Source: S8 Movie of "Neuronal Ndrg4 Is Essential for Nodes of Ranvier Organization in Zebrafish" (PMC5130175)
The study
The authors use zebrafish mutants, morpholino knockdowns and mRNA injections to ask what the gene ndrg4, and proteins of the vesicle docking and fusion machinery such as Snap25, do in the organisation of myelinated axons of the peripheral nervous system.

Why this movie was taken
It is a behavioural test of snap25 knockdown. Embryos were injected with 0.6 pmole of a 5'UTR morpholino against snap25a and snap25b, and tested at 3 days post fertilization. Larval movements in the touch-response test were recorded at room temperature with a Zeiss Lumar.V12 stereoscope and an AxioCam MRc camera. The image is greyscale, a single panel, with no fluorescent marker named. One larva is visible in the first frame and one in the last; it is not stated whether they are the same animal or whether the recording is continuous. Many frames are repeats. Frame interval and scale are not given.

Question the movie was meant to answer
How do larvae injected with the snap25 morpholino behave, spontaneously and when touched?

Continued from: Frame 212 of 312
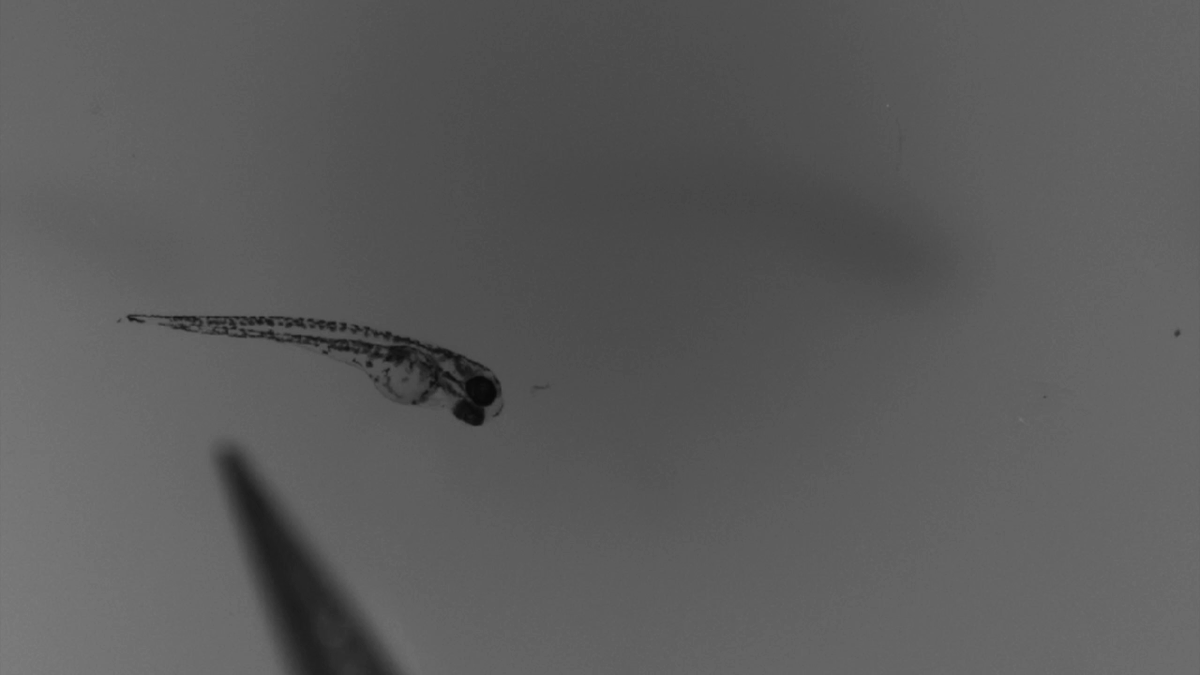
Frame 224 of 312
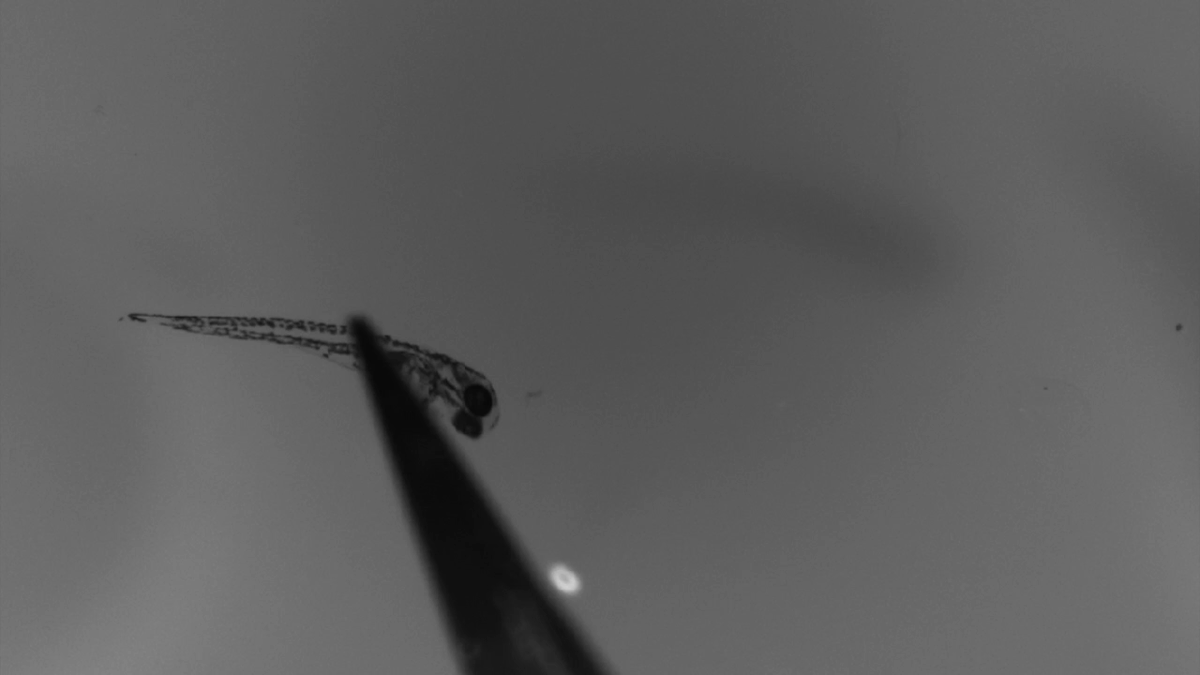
The larva's touch circuit is probably being stimulated now, or is about to be, but its trunk muscle produces no escape. The probe has come across the flank just behind the yolk, over skin supplied by Rohon-Beard endings, with its tip at the dorsal edge of the trunk. The tip is sharper than at frame 212 but still soft, so it may be pressing lightly or hovering just above.

The head and yolk dip slightly toward the ventral side while the tail tip stays in place. Pressure or displaced water could cause this passively, and a feeble contraction cannot be excluded. Because the larva lies largely on its side, a left-right C-bend would be partly directed toward or away from the viewer and would appear mainly as shortening. Body length is almost unchanged, which argues against a strong bend held at this moment. If contact is real, the lack of escape fits weak Snap25-dependent transmission, but a brief response could have been missed between frames.

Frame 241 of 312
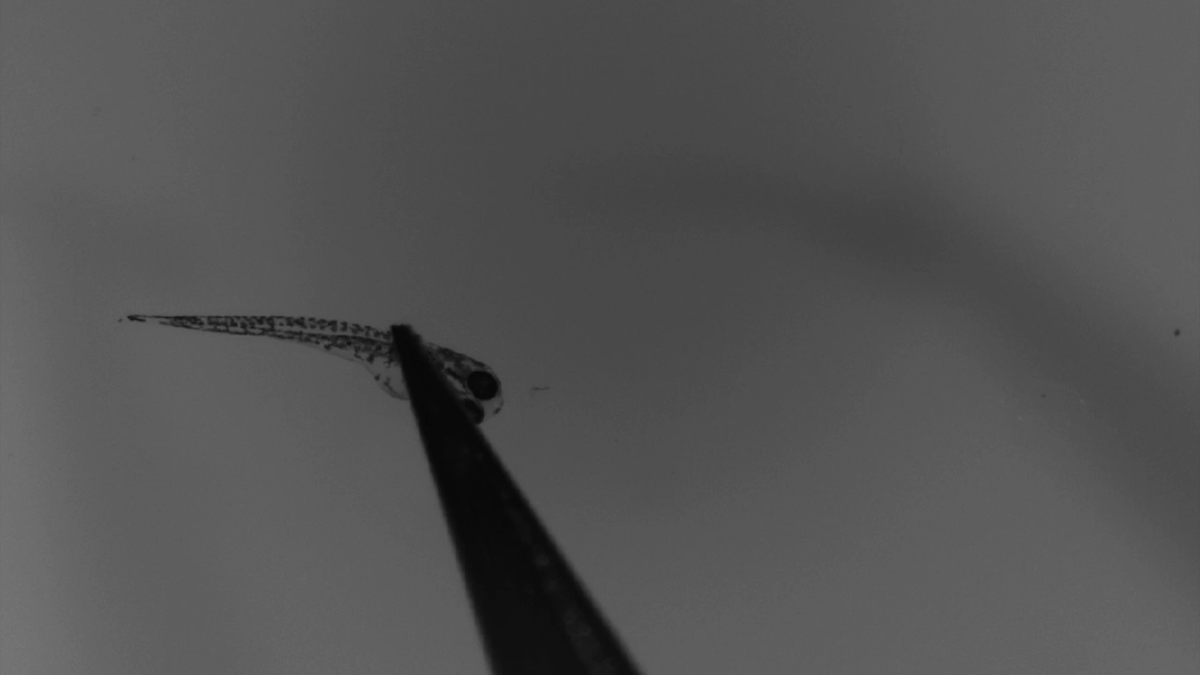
The larva is now very probably being touched, and its trunk muscle shows no escape contraction in this image. The probe tip has moved toward the head and come into sharp focus with the animal, lying across the dorsal flank above the yolk. Rohon-Beard endings, perhaps with trigeminal ones near the head, should detect it. At frame 224 the softer tip may still have been hovering.

The head swings slightly dorsally, reversing its earlier dip, while the tail tip stays put and body length barely changes. Pressure from the probe on a compliant body explains this better than a C-bend, although a feeble contraction or a brief bend between images remains possible.

This is a single image of contact, so it cannot yet be called a failure. In the study's wild-type recording, a larva also holds its posture in an image with the probe on its tail, then has darted away by the next one. If the bend at frame 130 was active, this larva's muscle can shorten, so complete muscle failure is already less likely here. Weak Snap25-dependent transmission, or a subthreshold touch, remains open.

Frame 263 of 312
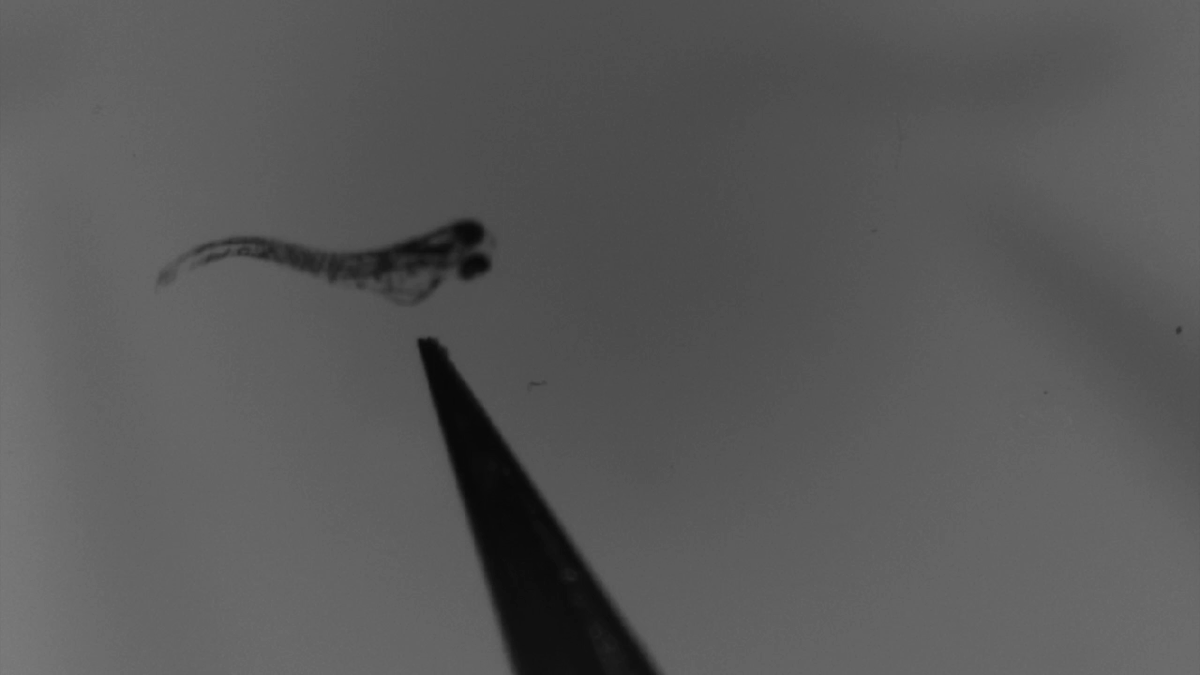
The larva's trunk muscle is now very probably contracting, so this touch seems to have produced a motor response. In the image just before, held through frame 262, the probe lay across its flank. By frame 263 it has left the probe, moved sideways by about a third of a body length, rolled to show both eyes, and thrown its body into an S, with trunk and tail curving in opposite directions. A push or flow from the probe could lift and roll it, but would not readily impose two opposite bends. Its blur fits movement during exposure, though it may also have left the focal plane.

The S suggests a wave of contraction along the trunk segments, perhaps with both sides recruited, although passive tail lag could contribute. Some sensory-to-motor transmission, including acetylcholine release, therefore probably survives, consistent with partial Snap25 loss. The snout has gained no forward ground, so propulsion looks poor so far.

The response appears in the very next image after the contact, so there is no evidence that it was delayed. The interval between images is unknown, so its latency cannot be measured.

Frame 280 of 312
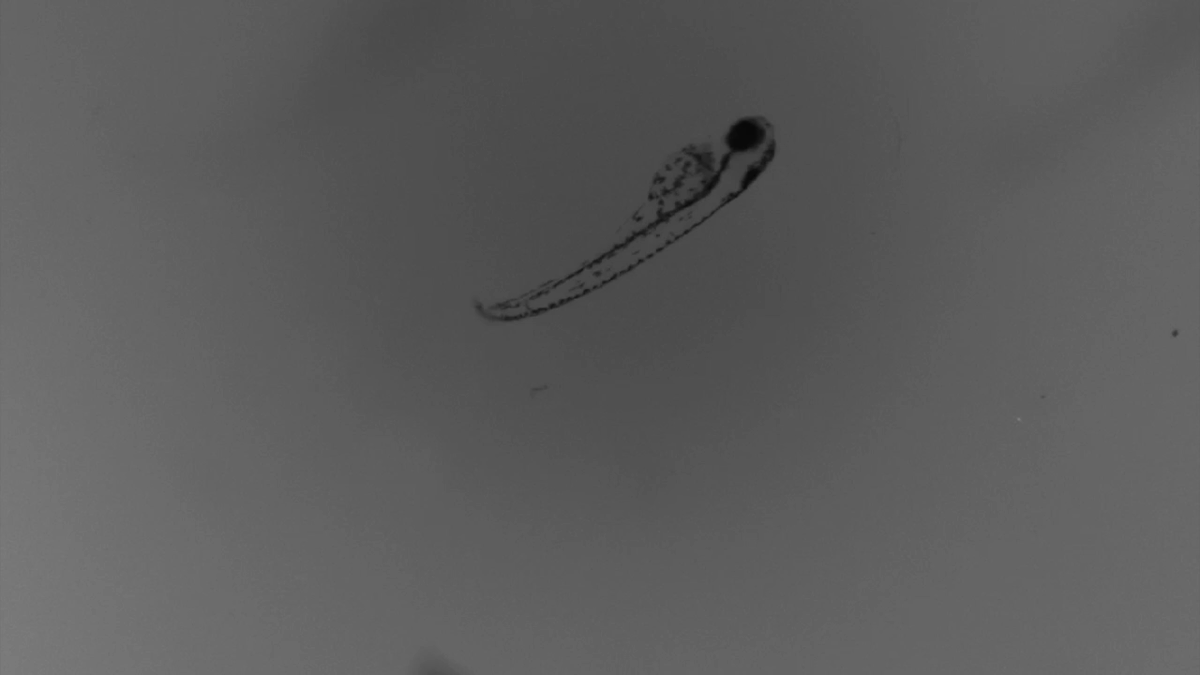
The larva's touch circuit has now probably driven a short burst of swimming, which is nearly over. The S-shape, held as one repeated image until frame 279, has been replaced at frame 280 by a head advanced about 0.8 body length, away from the probe. Nearby debris hardly moves and the probe has almost left in the opposite direction, so flow is a weak explanation, although a push in the gap is not excluded.

This supports surviving sensory-to-motor transmission, including acetylcholine release, probably because Snap25 loss is partial, and corrects my frame 263 impression of poor propulsion. The trunk is now sharp and smoothly curved, but the tail tip is blurred and hooked ventrally, so it is probably still moving, either in a stroke or in passive trailing.

The larva has also rolled onto its other flank. Poor balance is possible, but resting larvae of this age often lie this way. In the study's wild-type recording, a touched larva was carried about two body lengths by the next image, against about a third of a body length here and then 0.8. The response therefore looks weaker, but intervals between images are unknown and may differ, so this is not a comparison of speed.

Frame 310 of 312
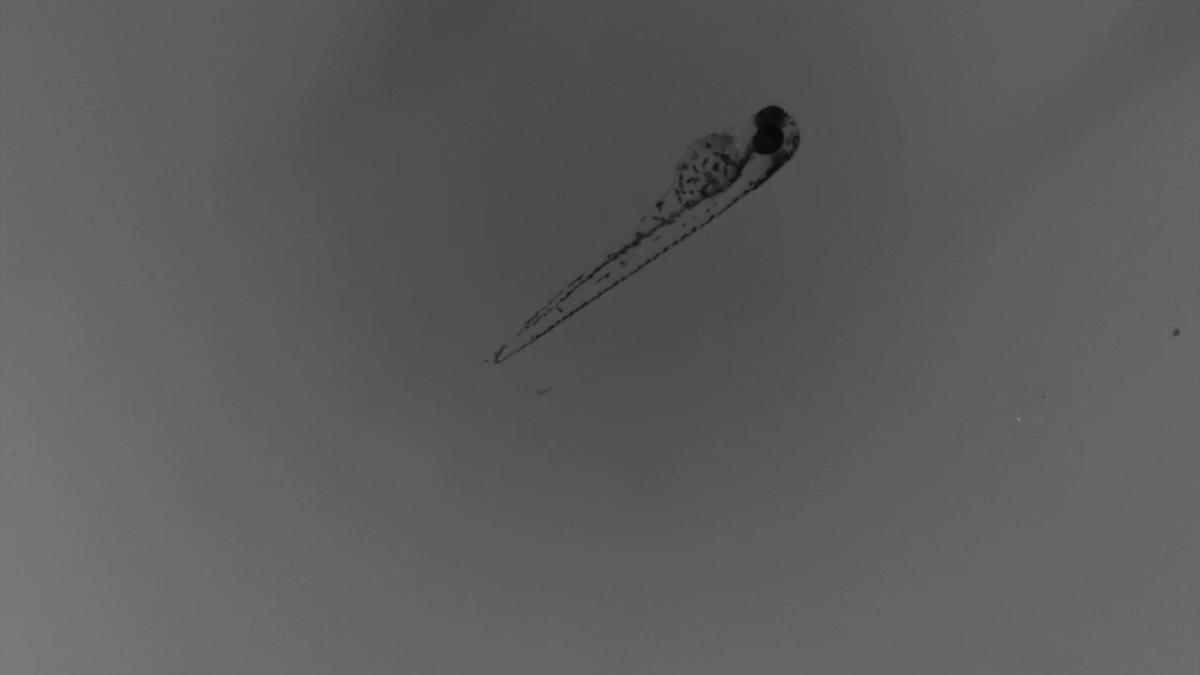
The larva's swimming burst now ends: its trunk muscle relaxes or makes one last weak tail stroke, and the motor system then falls silent. By frame 284 the hooked tail has swung dorsally and the whole body has straightened, while the head has advanced by less than a tenth of a body length and the larva has rolled enough to show both eyes.

Straightening could be elastic recoil of the notochord and trunk or a final contraction; these images cannot separate them. From frame 284 to 310, with the probe gone, the larva holds its tilted posture without righting or swimming spontaneously. Only three distinct images cover this rest, so its duration is unknown.

Overall, this larva probably gave a brief touch response with little spontaneous movement, which fits reduced but not abolished Snap25-dependent transmission. Without a control larva here, the size and site of the defect remain open.

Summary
In zebrafish larvae, skin sensory neurons excite hindbrain and spinal circuits, and motor neurons then release acetylcholine onto trunk muscle. Snap25 helps vesicles fuse at the chemical synapses along this route. The file repeats only 21 distinct images, eight before frame 125 and thirteen after, so its stillness is sampled sparsely.

In the first recording, the larva rests (frame 1) and is then very probably touched and pushed at the yolk flank (images at frames 31 and 53). It rolls and turns almost as a rigid body (by frame 70), more like a limp body being moved than an escaping one, and stays tilted until frame 124.

At frame 125 a second recording probably begins. This larva, perhaps a different one, makes one small reversible bend at frame 130 without a visible probe, then rests. Touch is very probable in the image at frame 241. In the very next image, at frame 263, the body is thrown into an S, and by frame 280 it has advanced a further 0.8 body length. It straightens by frame 284 and stays still and tilted through frame 310. Probably some synaptic transmission survives, at least in this larva.

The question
The movie answers partly. Spontaneously, the larvae were mostly still: no swimming without the probe appears in the images at frames 1 or 87–124, and only one weak, probably active bend appears at frame 130. When touched, the first recording shows no clear escape in two images of probable contact (frames 31 and 53). The second shows a probable short swim by the image after contact (frames 263–284), so there is no evidence of a delayed or failed first touch. The behaviour looks reduced but not abolished, and varies between recordings.

The study's other movies support a deficit. A wild-type larva imaged in the same way held its posture under the probe in one image, had gone about two body lengths by the next, and then left the view. A larva given snap25b mRNA with the morpholino was strongly bent and moving in the image after the probe reached it, then gone. Rescue argues against off-target toxicity as the whole cause. Yet wild-type larvae also lie still on their sides, and one stayed in place through more than one image with the probe over it. Few larvae are shown and the timing is unknown. The movie cannot measure the defect or locate it: weak vesicle release at synapses fits, but so does poor impulse conduction along disorganised myelinated axons, the study's own subject.

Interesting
1. Touch outcome differed: no escape in the first recording, a probable swim in the second. Residual Snap25 may vary between larvae, or touch site and strength may matter. Confidence is low to moderate. Calibrated touches filmed at high speed, with Snap25 measured in each larva, would separate these.

2. Swimming stopped after about one body length (frames 263–284). Synapses may start a burst but fail to sustain release, axons may conduct poorly, or the circuit may end it early. Confidence is low, because much of the path is missing. Motor nerve and muscle recordings during repeated stimulation would separate fading transmission from conduction block; direct muscle stimulation would test contractility.

3. The larva bent once without becoming a swimmer (frame 130). Motor neurons may fire spontaneously while rhythmic spinal output is too weak. Confidence is moderate that the bend was active, because debris beside the snout did not move, but low for the cause. Motor neuron calcium imaging in still water, or NMDA-evoked fictive swimming, could test this.

